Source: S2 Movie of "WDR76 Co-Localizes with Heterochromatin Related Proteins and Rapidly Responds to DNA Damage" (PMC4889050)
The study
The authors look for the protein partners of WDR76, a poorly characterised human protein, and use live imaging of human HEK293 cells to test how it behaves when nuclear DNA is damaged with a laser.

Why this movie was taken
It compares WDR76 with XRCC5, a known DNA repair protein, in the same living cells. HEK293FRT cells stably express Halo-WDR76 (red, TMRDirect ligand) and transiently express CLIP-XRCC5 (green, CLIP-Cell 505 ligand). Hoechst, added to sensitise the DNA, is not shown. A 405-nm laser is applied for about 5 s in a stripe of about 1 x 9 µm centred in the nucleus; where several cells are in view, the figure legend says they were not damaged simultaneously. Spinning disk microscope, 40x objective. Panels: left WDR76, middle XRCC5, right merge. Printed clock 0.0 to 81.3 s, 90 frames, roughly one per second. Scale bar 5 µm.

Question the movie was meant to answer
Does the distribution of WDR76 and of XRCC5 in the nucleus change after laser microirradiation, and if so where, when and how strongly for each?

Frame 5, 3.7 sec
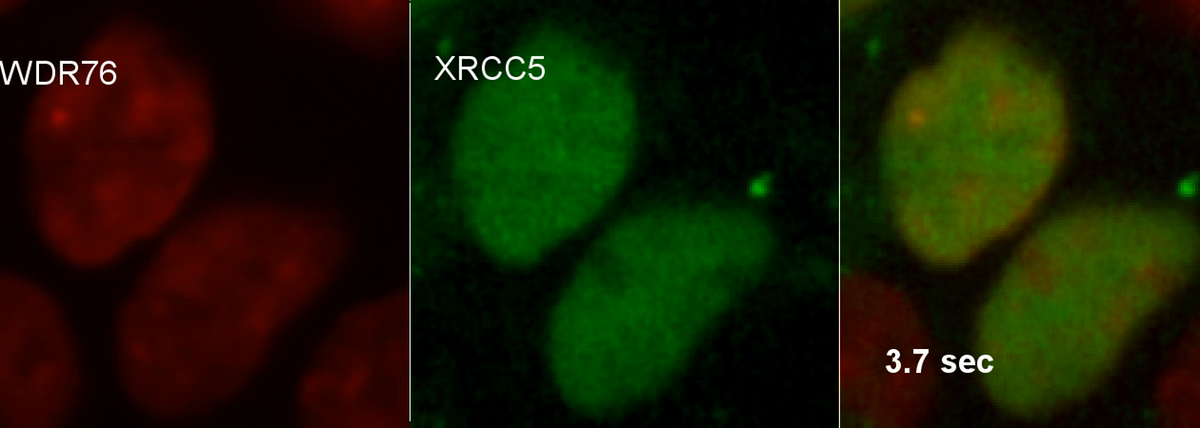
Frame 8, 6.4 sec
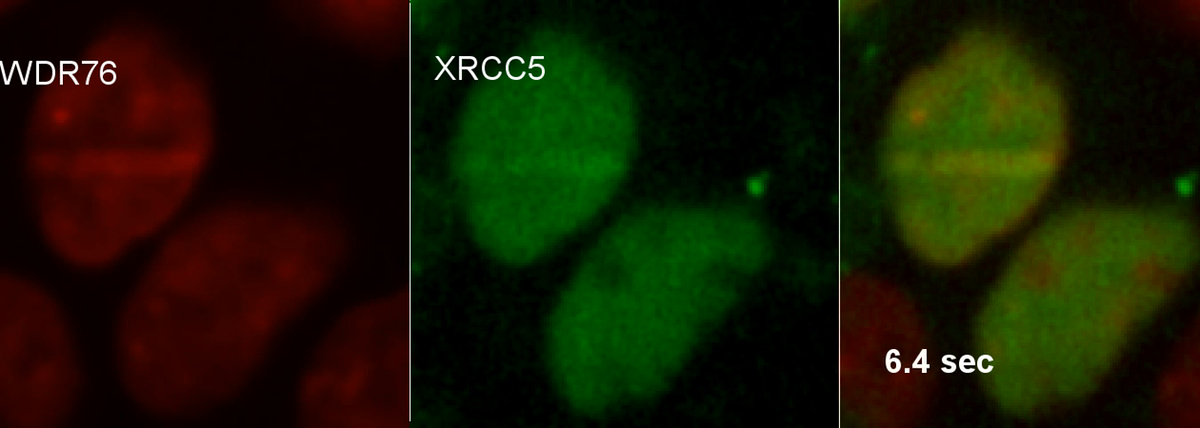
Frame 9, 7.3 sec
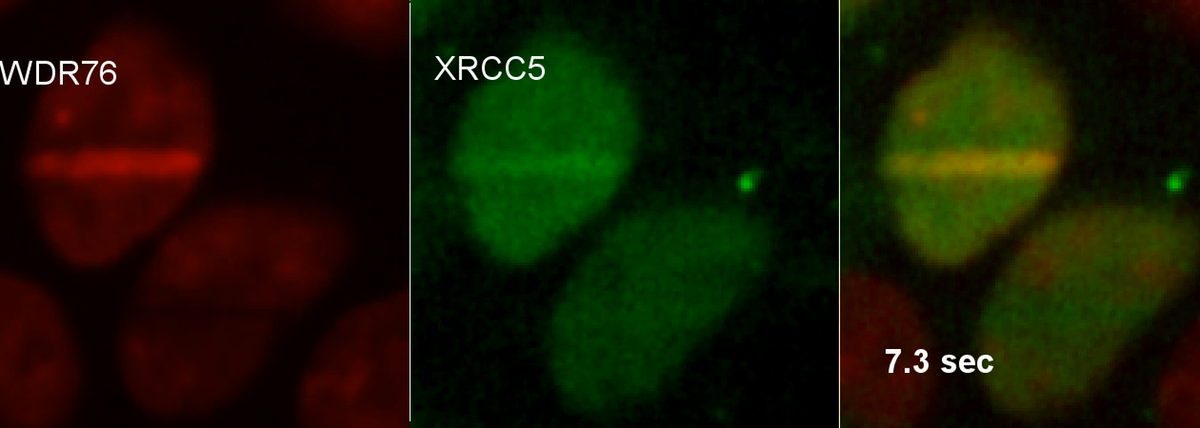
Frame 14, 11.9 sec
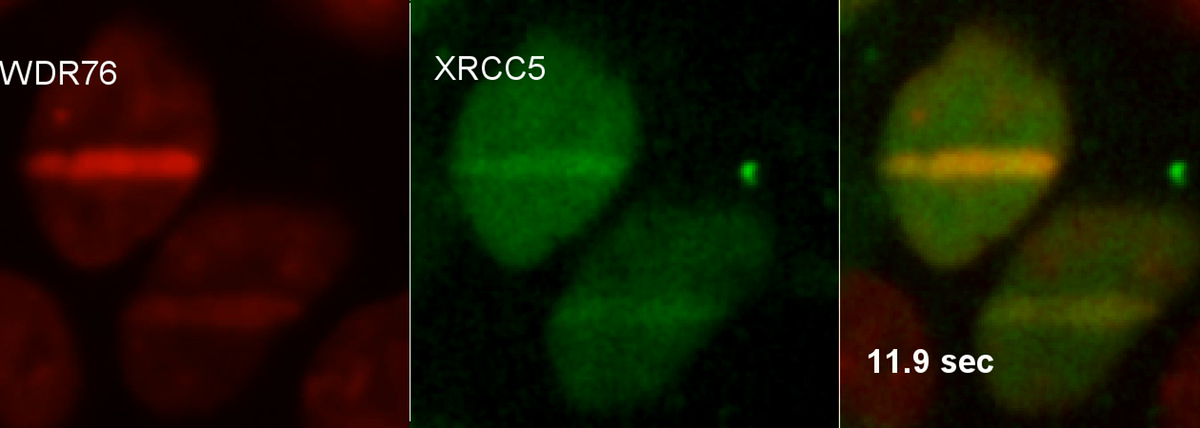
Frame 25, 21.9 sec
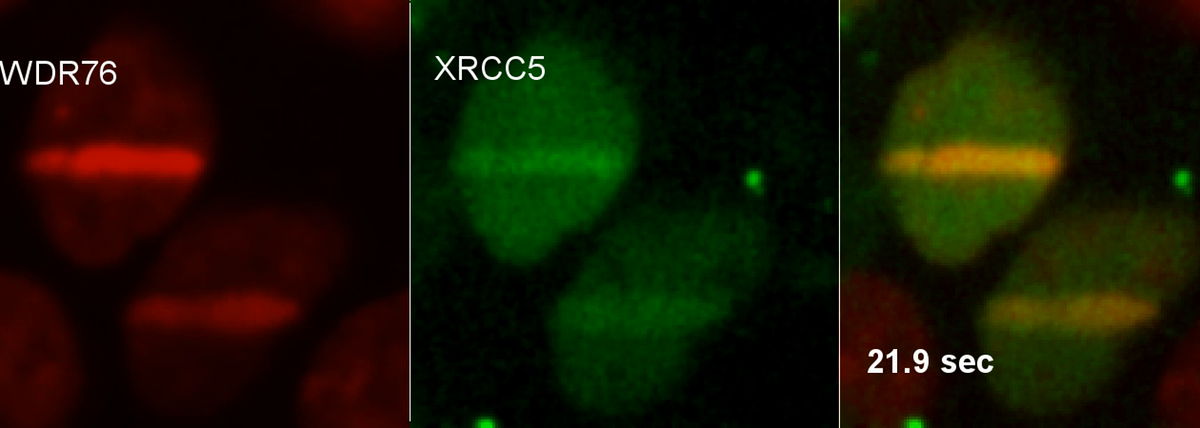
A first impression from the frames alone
WDR76 moves strongly to damaged chromatin just after Ku and stays. Seen: after the inferred hits (frames 5 and 9), an XRCC5 line appears first. WDR76 becomes visible about 1-2 s later on the clock, ends far more concentrated over its own nucleoplasm than XRCC5, and stays to frame 90. Known: Ku marks accessible double-strand ends. Inference: the stronger relative capture of WDR76 suggests a more abundant feature than Ku-occupied ends, such as altered chromatin, PAR or other lesions. Two nuclei repeat the order, but WDR76 bleaching on the path could create part of the lag.

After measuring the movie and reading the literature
WDR76 gathers strongly at laser-damaged DNA, as published
In both laser-cut nuclei of this movie WDR76 builds a far brighter and lasting line than the repair protein Ku80, as the paper already plots; the line appears 2-3 frames later than Ku80's, but bleaching by the damaging laser could account for much of that delay and this movie cannot settle it.

What cannot be tested here comes first. No Halo-only control, Ku loss, matched dyes or true time stamps exist for this movie, and the half-rise test meant to remove the bleaching offset gave different answers in its two nuclei.

What is seen is firm. In 2 of 2 hit nuclei a green XRCC5 (Ku80) line is measurable in the first frame after the laser and WDR76 exceeds its starting value two to three frames later. WDR76 then reaches 3.8 times its pre-laser stripe-to-nucleoplasm ratio, against 1.7-1.8 for XRCC5, and remains near 3.6-3.8 at frame 90. This is movement of protein: after one bleaching step the nuclear total is nearly constant while distant nucleoplasm is drained and the stripe doubles in absolute signal. WDR76 also forms a stripe in 10 of 10 hit nuclei in five other movies, though in one S3 nucleus it fades from about 2.2 to 1.85. No second XRCC5 movie exists.

The order is uncertain. The damaging pulse also bleaches. WDR76 is left with a local trough (0.77, 0.58) and must refill it, whereas XRCC5 darkens across the nucleus and shows none. Over 12 nuclei a deeper trough accompanies a later visible WDR76 line (rho -0.91), although both values come from one curve and may partly reflect when the first frame was taken. In the single CLIP-WDR76 nucleus the trough is only 0.98 and the rise follows at once. Against my reading, the bottom nucleus keeps a 1.1-3.6 frame lag under every half-rise choice, while the top gives -4.0 to +0.5; and WDR76 trails PARP1 in 2 of 2 S4 nuclei although PARP1 dips too. I put bleaching and sampling as the main cause at about 60%.

The clock probably skips laser pauses: recruitment jumps by about five to seven frames' worth at several steps, once in both nuclei together, but the vesicle test is ambiguous.

The paper already reports the strength and plots the trough, the crossing with XRCC5 at about 4 s and the higher plateau (Fig 3B; Fig 5B). It makes PAR unlikely (S4 Fig). Whether WDR76 marks something more plentiful than Ku-bound ends is untested: published WDR76 maxima run from about 1.18 to 1.65 with label and set-up. The nearest methods paper shows bleaching can distort early order, yet still found a true order for its proteins. Verdict: a sound, published observation with an unresolved delay.

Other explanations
(1) WDR76 truly binds a second or two after Ku. For: visible order 2 of 2 nuclei; bottom nucleus lags by every half-rise choice (1.1-3.6 frames); slower than PARP1 in S4. Against: top nucleus shows none (-4.0 to +0.5); S3 WDR76 half-rise is earlier than RPA1 in 2 of 2 (3.3 v 5.2; 2.7 v 4.3); channels are taken alternately. About 35%.
(2) A feature more plentiful than Ku-bound ends captures WDR76. For: 3.8 v 1.7-1.8 in 2 of 2 nuclei; 49 v 7 cells in Fig 3C. Against/confounded: dyes, stable v transient expression, probable untagged Ku, bleaching; a captured fraction is not a count of sites. Published maxima: CLIP-WDR76 about 1.27 (S3 Fig), Halo-R110-WDR76 about 1.18 (S4 Fig), Halo-TMR-WDR76 about 1.65 and CLIP-XRCC5 about 1.24 (Fig 3). Counter-evidence to my dye argument: the tag swap still leaves WDR76 above RPA1, and RPA1 is lower with Halo-TMR (about 1.18) than with CLIP (about 1.37). About 40%, untested.
(3) PAR is the feature. Against: PARP inhibitor to 100 uM changes neither amplitude nor kinetics, while Alc1 is lost (S4 Fig). About 5%.
(4) Dye or Hoechst photoproduct. Against: conserved total with depletion, gradual rise, CLIP repeat, mCherry alone 1.03. About 3%; Halo-only not run.

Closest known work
Nearest: PMC4889050, the source (opened): same data; strength, trough, crossing and plateau plotted. Left as new: only the untested Ku-order and lesion-abundance readings, plus the technical note that the clock probably skips laser pauses.
PMC6284507 (opened at passages): molecules at the cut are bleached during irradiation, preventing early analysis; the PARP1-ALC1 difference was less pronounced after swapping fluorophores, but PARP1 was still found earlier, so a bleaching confound does not exclude a true order. Different proteins.
PMC4389229 (opened at passages): WDR76 on chromatin and moving to foci under stress; no laser stripe in passages read.
PMC6408525 (opened at passages): XRCC5 scores among the most negative in the WDR76 purification; no imaging in passages read.
PMC8381207 (opened at passages): review restating the source.

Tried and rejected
My first draft said half-rises coincide within one frame; a sensitivity test did not uphold this, so it is withdrawn. Also in a check, with another baseline, stripe-based half-rises put WDR76 about 1.6-1.7 frames after XRCC5 in both nuclei. Panel misalignment: merge agrees within 2 px. Imaging bleaching: unhit neighbours change at most about 4%. Hidden time: vesicle jumps 9.9 px at 8>9 but not at 13>14, so the gap is inferred from recruitment steps and red frame differences, with similar steps in S1, S3 and S4. Channel timing: in S4 green changes one frame before red in 2 of 2 nuclei, so same-numbered frames are not simultaneous. CLIP proteins do dip elsewhere (PARP1 0.71-0.83, CBX1 0.87-0.94), so a trough is not peculiar to Halo-TMR.

